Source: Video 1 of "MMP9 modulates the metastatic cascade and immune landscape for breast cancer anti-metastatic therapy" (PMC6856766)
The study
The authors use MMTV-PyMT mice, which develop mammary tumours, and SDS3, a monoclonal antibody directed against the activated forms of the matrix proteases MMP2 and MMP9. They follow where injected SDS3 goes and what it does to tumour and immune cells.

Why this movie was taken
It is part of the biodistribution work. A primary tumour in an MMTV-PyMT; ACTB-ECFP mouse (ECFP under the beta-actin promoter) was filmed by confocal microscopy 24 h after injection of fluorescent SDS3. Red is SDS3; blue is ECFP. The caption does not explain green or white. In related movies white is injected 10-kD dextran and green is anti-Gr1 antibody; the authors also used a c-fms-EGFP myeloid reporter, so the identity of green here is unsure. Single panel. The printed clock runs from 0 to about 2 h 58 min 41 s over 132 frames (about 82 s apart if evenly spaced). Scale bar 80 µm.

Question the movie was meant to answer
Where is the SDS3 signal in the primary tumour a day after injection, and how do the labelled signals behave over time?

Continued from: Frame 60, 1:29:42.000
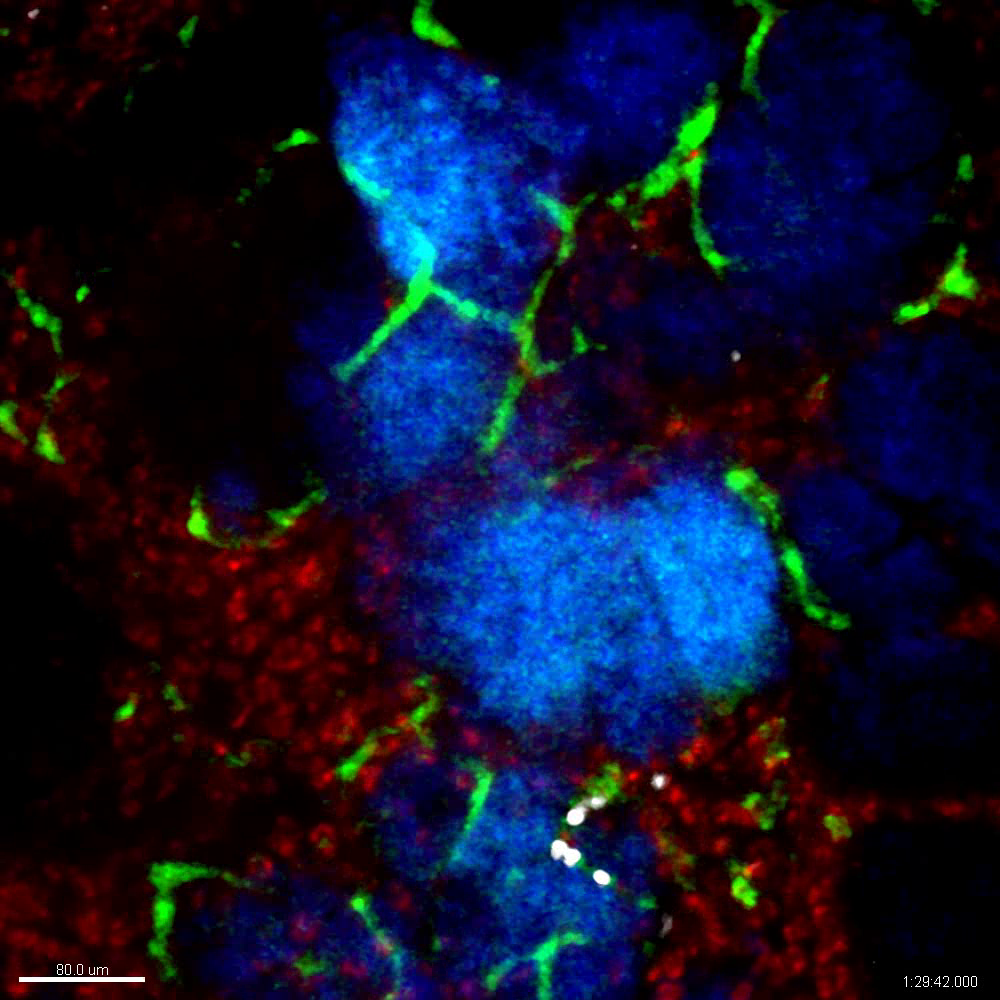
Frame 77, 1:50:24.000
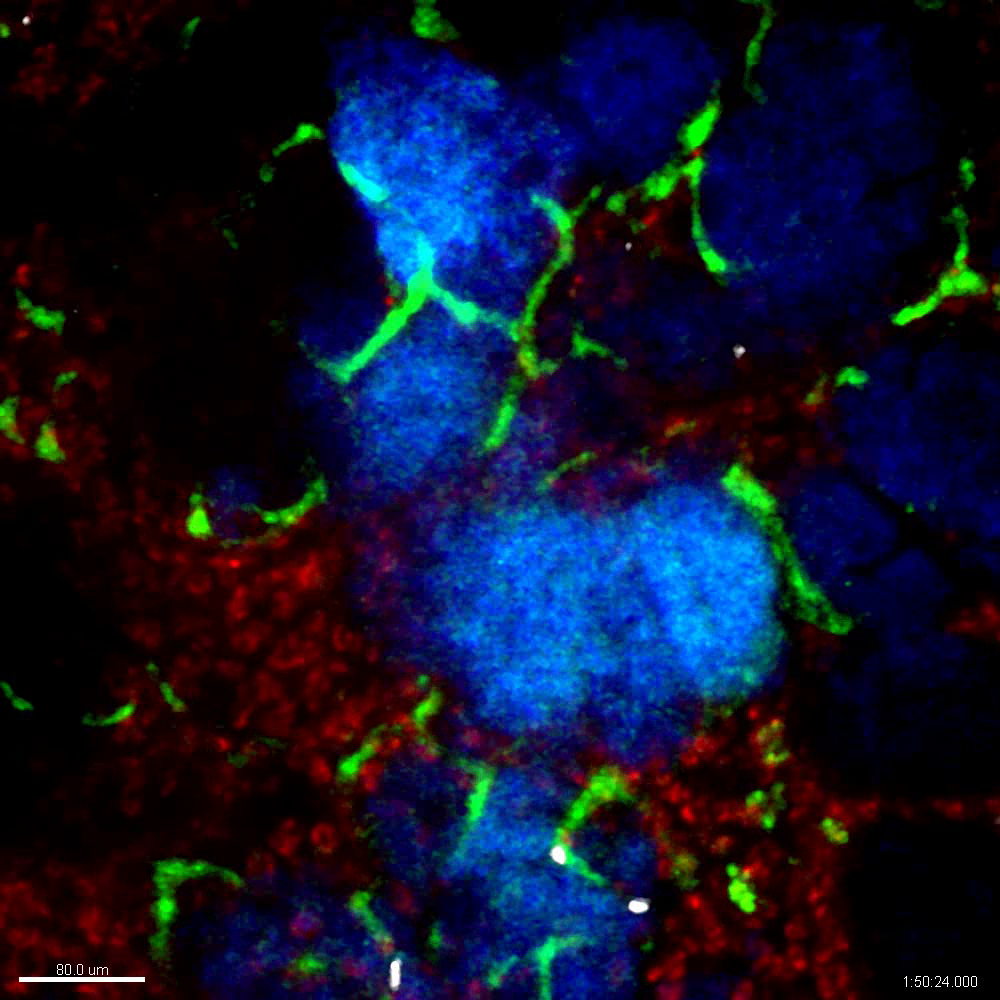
The small vessel around the lower nest reopens as its leukocyte-sized cells move on, then takes another group. At 1:36:36 the cluster at the fork has thinned to one body, and tracer fills the segment above it, as though plasma replaced cells that had occupied the lumen. This strengthens the intravascular reading and shows the blockage was reversible. One body at the mouth of the outgoing branch lingers and stretches to about 15 µm by 1:42:21, fitting crawling or squeezing. By 1:46:57 several bodies are spaced from the upper end to the fork. Between 1:49:15 and 1:50:24 one of the pair at the fork apparently reaches the branch's far end, about 46 µm in 69 s, so cells can also be swept along rather than crawl; one body stays at the fork.

In a neighbouring capillary, a body waits at one end from 1:34:18 to 1:45:48 and then advances in every frame, elongating as it covers about 50 µm by 1:50:24. Roughly 11 µm/min, stepwise and along the tracer-filled lumen, matches neutrophil crawling in inflamed venules, about 10 µm/min (PMC4007766), and makes it likely that one cell is being followed. SDS3 remains stromal and stationary.

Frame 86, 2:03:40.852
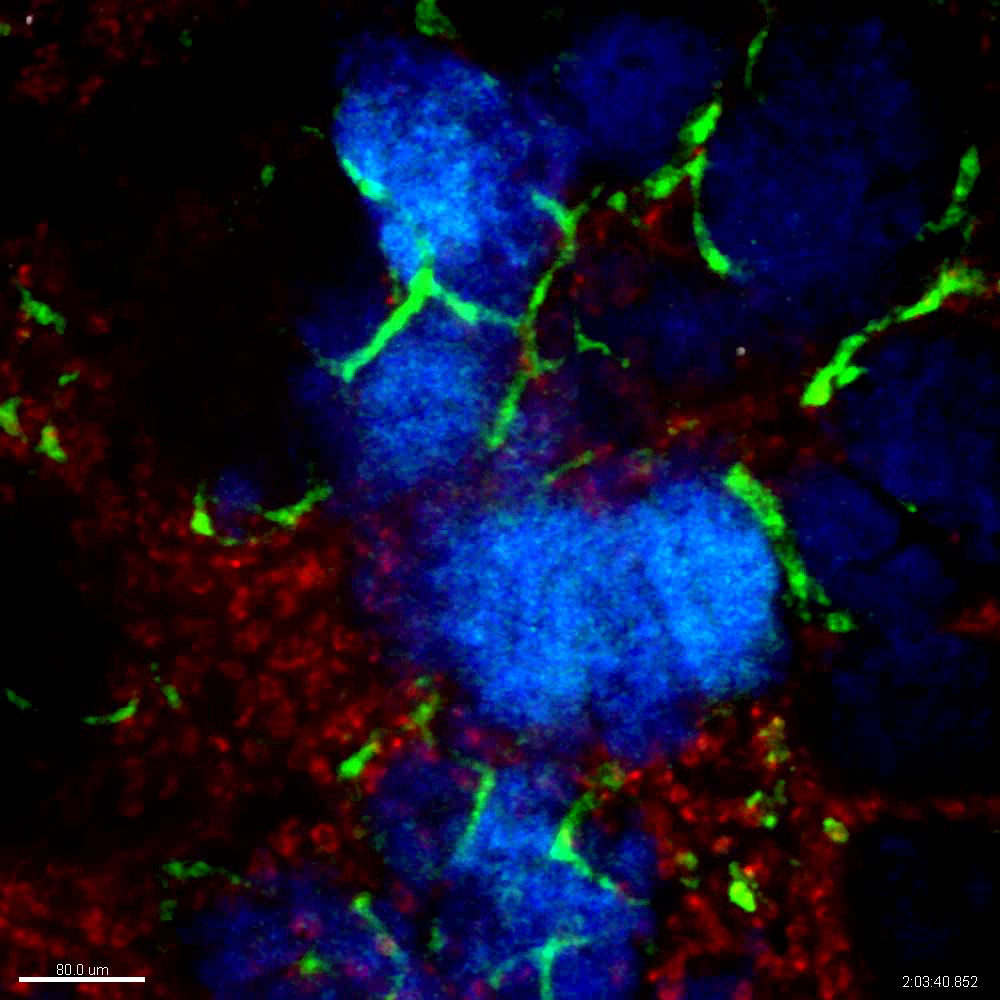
A stretch of tumour vessel between the upper and right-hand nests fills with tracer, probably because plasma flow has reopened it. Separated tracer patches at 1:50:24 gain faint pieces between them by 1:52:42, then join within 69 s at 1:55:00 into a bright tube roughly 100 µm long that lasts through 2:03:40. The SDS3 pattern around it does not change during the filling, which favours late or intermittent perfusion over a shift in depth, although tracer is slowly weakening in other vessels.

The small vessel around the lower nest empties of labelled cells, and not all leave the same way. The body at its fork travels back up the limb, seen at a new position in each frame from 1:50:24 to 1:55:00 and covering about 55 µm, while the one beyond the branch creeps outward. Roughly 12 µm/min, steady and against the earlier direction of traffic, fits neutrophil-like crawling; reversed flow is less likely with the other body moving outward. After a four-minute recording break only faint remnants of label persist near the branch's exit, and these fade by 2:02:30. By 2:03:40 tracer occupies the fork. SDS3 stays stromal and stationary.

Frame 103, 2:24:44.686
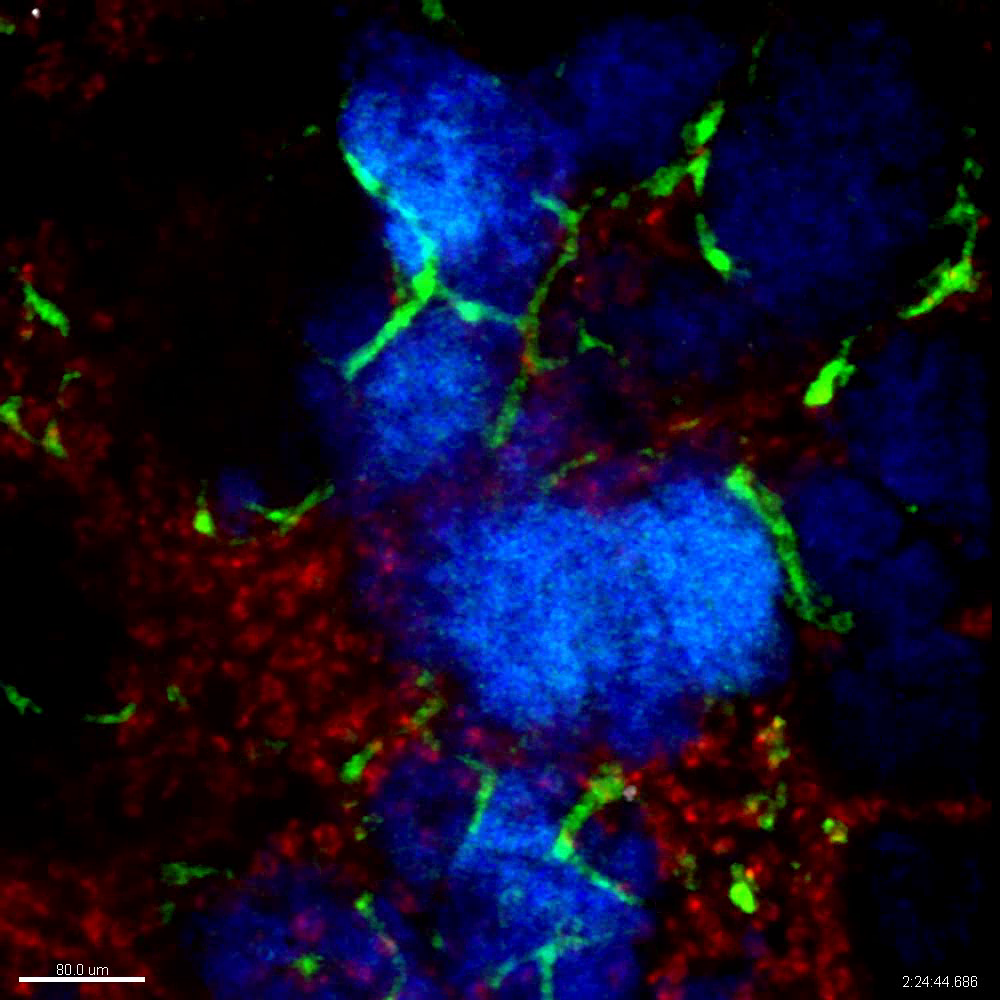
Labelled, leukocyte-sized cells re-enter the small vessel around the lower nest, but now singly, and at least one is carried through by flow. A body seen at the upper limb at 2:07:11 is about 30 µm further down at 2:08:21, creeps to just above the fork by 2:11:52, and one of the same size is at the far end of the outgoing branch at 2:13:02. If it is one cell, that last step of about 80 µm in 70 s is far too fast for crawling, so plasma must run from limb to branch. A smaller labelled body repeats the step between 2:22:24 and 2:23:34. Bodies also rest in SDS3-rich stroma just beyond the upper limb from 2:13:02 to 2:16:33 and, after an absence, around 2:21 to 2:22; by 2:24:44 a faint one lies against the limb. Tracer fills the limb well, so these cells do not block it for long.

A capillary along the upper right nest shrinks abruptly by 2:08:21, is nearly gone at 2:16:33, then returns from 2:18:53, while the newly filled vessel to its right also fragments. The SDS3 pattern around the capillary holds steady meanwhile, so interrupted filling is at least as likely as a shift in depth. The tracer remains sharply confined in lumens over two hours after arrival. SDS3 stays stromal and stationary.

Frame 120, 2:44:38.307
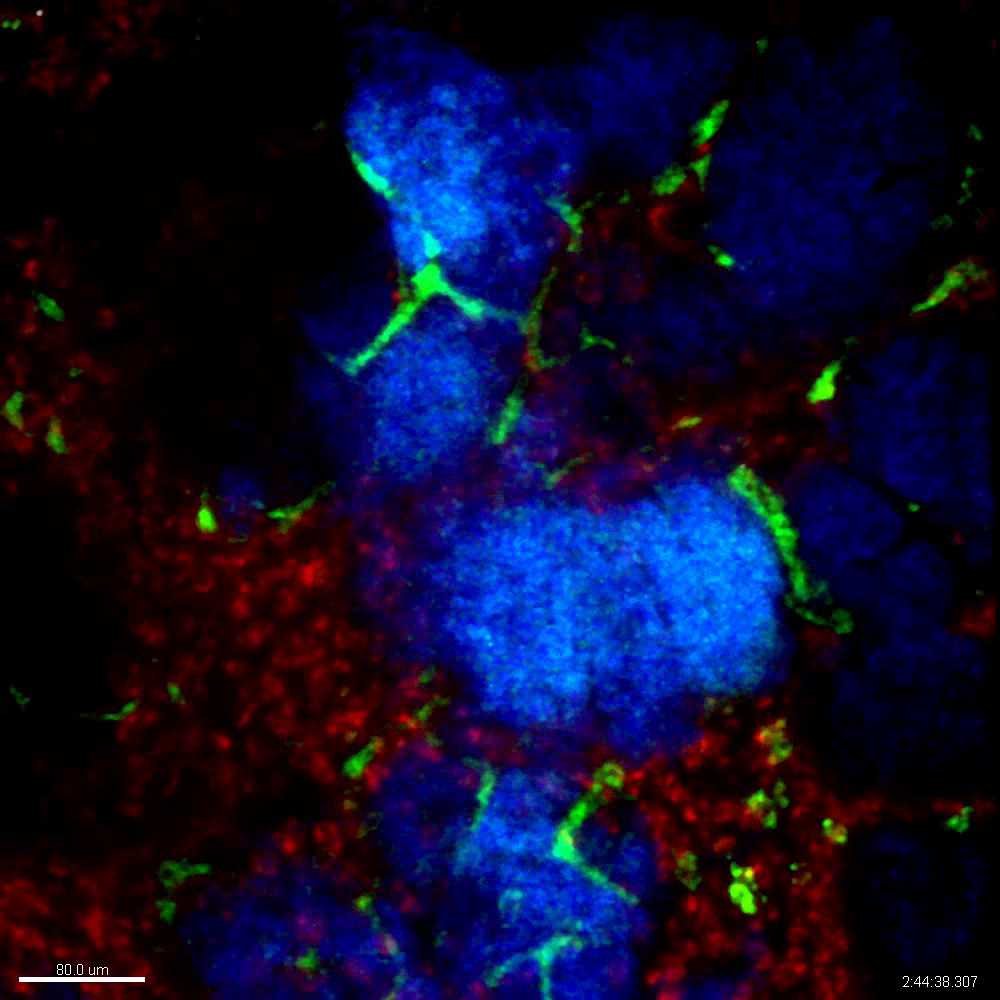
Labelled, leukocyte-sized cells have left the small vessel around the lower nest, and its lumen stays filled with tracer. The faint body against its upper limb is gone by 2:28:15. Elsewhere the label marks two different behaviours. Between the central and right-hand nests a small body reappears from 2:28 to 2:35 within a few micrometres of where one sat from about 0:54 to 2:12, so this is probably a long-term resident, cell or debris, going in and out of view rather than a passing cell. At the end of the vessel on the central nest's margin a body shows at 2:36:27, is brightest at 2:41:07 and has gone by 2:44:38, which fits brief arrest and release.

Several vessel segments thin or break, including one between the upper nests. The branch beside the upper right nest vanishes near 2:37:37 and partly returns; reduced filling, tracer clearance and slow depth drift could all contribute. By contrast, the tracer-bearing clumps in SDS3-rich stroma beside the lowest nest hold their brightness while the vessels fade, and look granular. Tracer kept after it wanes in the blood supports uptake by resident phagocytes. Most SDS3 remains stationary and outside the nests.

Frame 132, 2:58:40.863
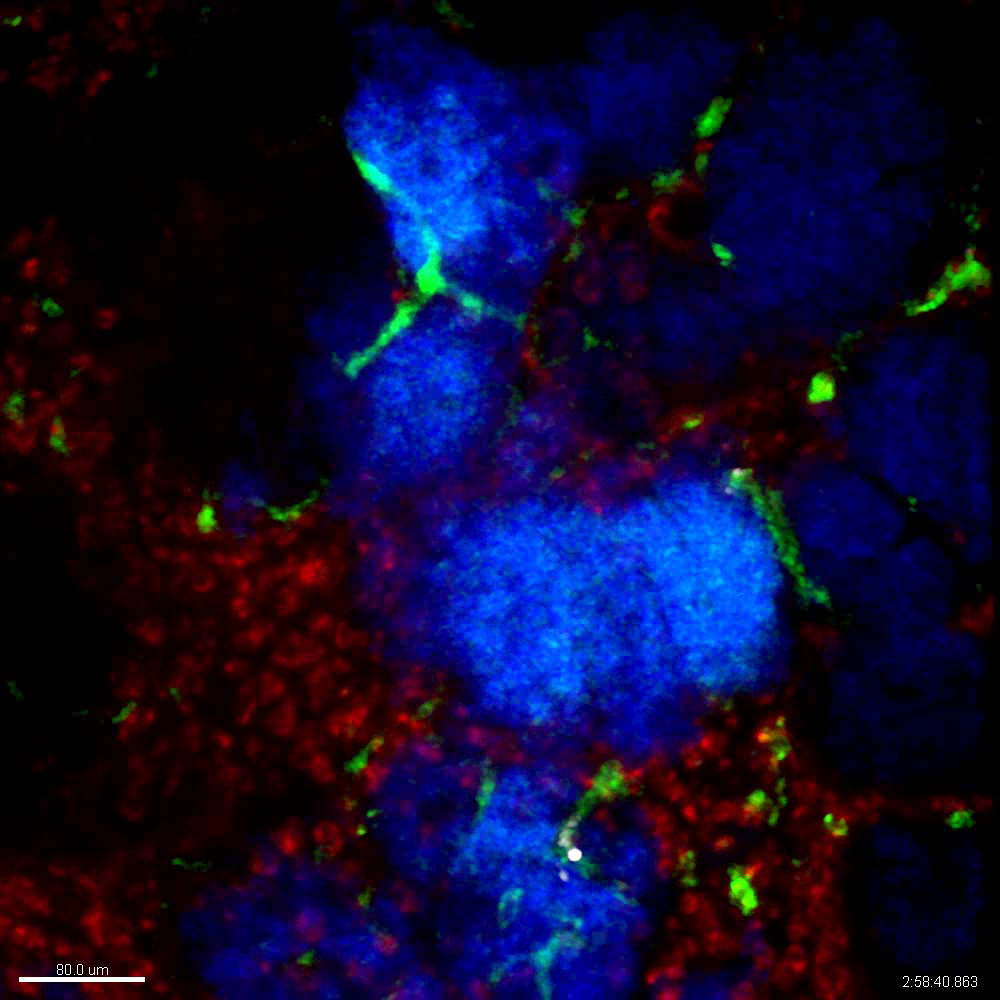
Labelled, leukocyte-sized cells re-enter the small vessel around the lower nest, so its clearance was again temporary. A compact body about 8 to 9 µm across appears at the upper limb at 2:45:49 and lies closer to the fork in every frame until 2:55:10. This is very probably one cell, which covered about 57 µm at 6 µm/min, a pace that fits neutrophil or monocyte crawling better than free flow. It then lingers at the fork while a smaller, fainter body follows down the limb and another piece shows just beyond the fork, either followers or parts of a stretched cell. Tracer weakens around the fork and in the outgoing branch, as it did when cells entered earlier, which suggests partial obstruction, but vessels elsewhere fade too, so clearance or depth drift remains possible.

Another small body stays at the upper end of the central nest's marginal vessel from 2:54 to 2:58:41, at the site where one paused before, consistent with brief arrest. Most SDS3 remains in stationary stromal clumps. Where mobile bodies earlier in the movie were dim enough to judge, they showed no clear SDS3 beyond their surroundings, so they are unlikely to be its main carriers; the brightest cells cannot be judged.

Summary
ECFP-expressing carcinoma cells form packed nests, and the stroma between them holds most of the SDS3, vessels and mobile leukocyte-sized cells. Throughout, granular SDS3 clumps keep their places relative to the nests in a realigned view, fitting antibody held by resident cells or bound to matrix. At 0:11:30 the third signal outlines a branching vessel network within about 69 s, best explained by a tracer arriving in the blood. It stays sharply bounded for more than two hours, so it is probably large; 10-kD dextran in the authors' Video 8 hazes the stroma within minutes. Labelled cells already pause in a small vessel around the lowest nest before tracer reveals it. They gather at its upper end from 0:20:42 and fill it in single file at 0:32:12, split at 0:59:48, thin out by 1:36:36, enter again by 1:46:57 and are gone by about 2:02, with a few returning later. Cells that can be followed move at 2–12 µm/min, as crawling leukocytes do, mostly outward but once back up the limb; occasional steps of 30–80 µm between frames suggest carriage by plasma. Tracer in vessels fades gradually through clearance, bleaching, reduced filling or depth drift.

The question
A day after injection, SDS3 lies outside most vessels, in the stroma and the septa between nests, and largely spares the tumour cells. It stays there as granular, mostly stationary clumps, losing only about a tenth of its signal, while tracer fills vessels and labelled cells come and go. The movie answers location and behaviour clearly at tissue scale: 0:00:00 shows the distribution, 0:11:30 places it outside the lumens, and 2:58:41 shows it persisting. It answers only partly which cells or matrix hold SDS3, because no identified stromal marker is shown. Mobile cells dim enough to judge carry no clear excess of SDS3. It cannot show that retention depends on active MMP2/9, since there is no control antibody.

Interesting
1. Labelled cells occupy one vessel in repeated waves (0:32:12–1:55, again from 2:06 and 2:45:49), and tracer beyond the fork dims when they enter the outgoing branch. Inflamed endothelium or narrow calibre may trap leukocytes reversibly and interrupt local plasma flow. Confidence in repeated occupancy is high, in leukocyte identity and flow effects moderate. Test with Ly6G, CD11b and platelet labels, adhesion blockade and flowing beads.

2. Tracer builds up in a few clumps within SDS3-rich stroma beside the lowest nest from about 0:30, levels off near 2:00 and persists to 2:58:41 while vessels fade. These sites carried SDS3 before the tracer came, and in Video 8 dextran likewise ends up in granular bodies among SDS3-bearing stroma. Local leakage and uptake by phagocytes that also hold SDS3 could explain this; confidence is moderate to high for accumulation, moderate for cell type. Test with macrophage and endothelial markers, z-stacks and macrophage depletion.

3. Some SDS3 forms rings or crescents around dark centres, roughly 15–30 µm across, clearest at 2:03:40 and 2:58:41. These could be large stromal cells with antibody around an unlabelled nucleus, or matrix around cells or vessels. Confidence is low. Test with nuclear, membrane and lysosomal dyes, and an isotype control.

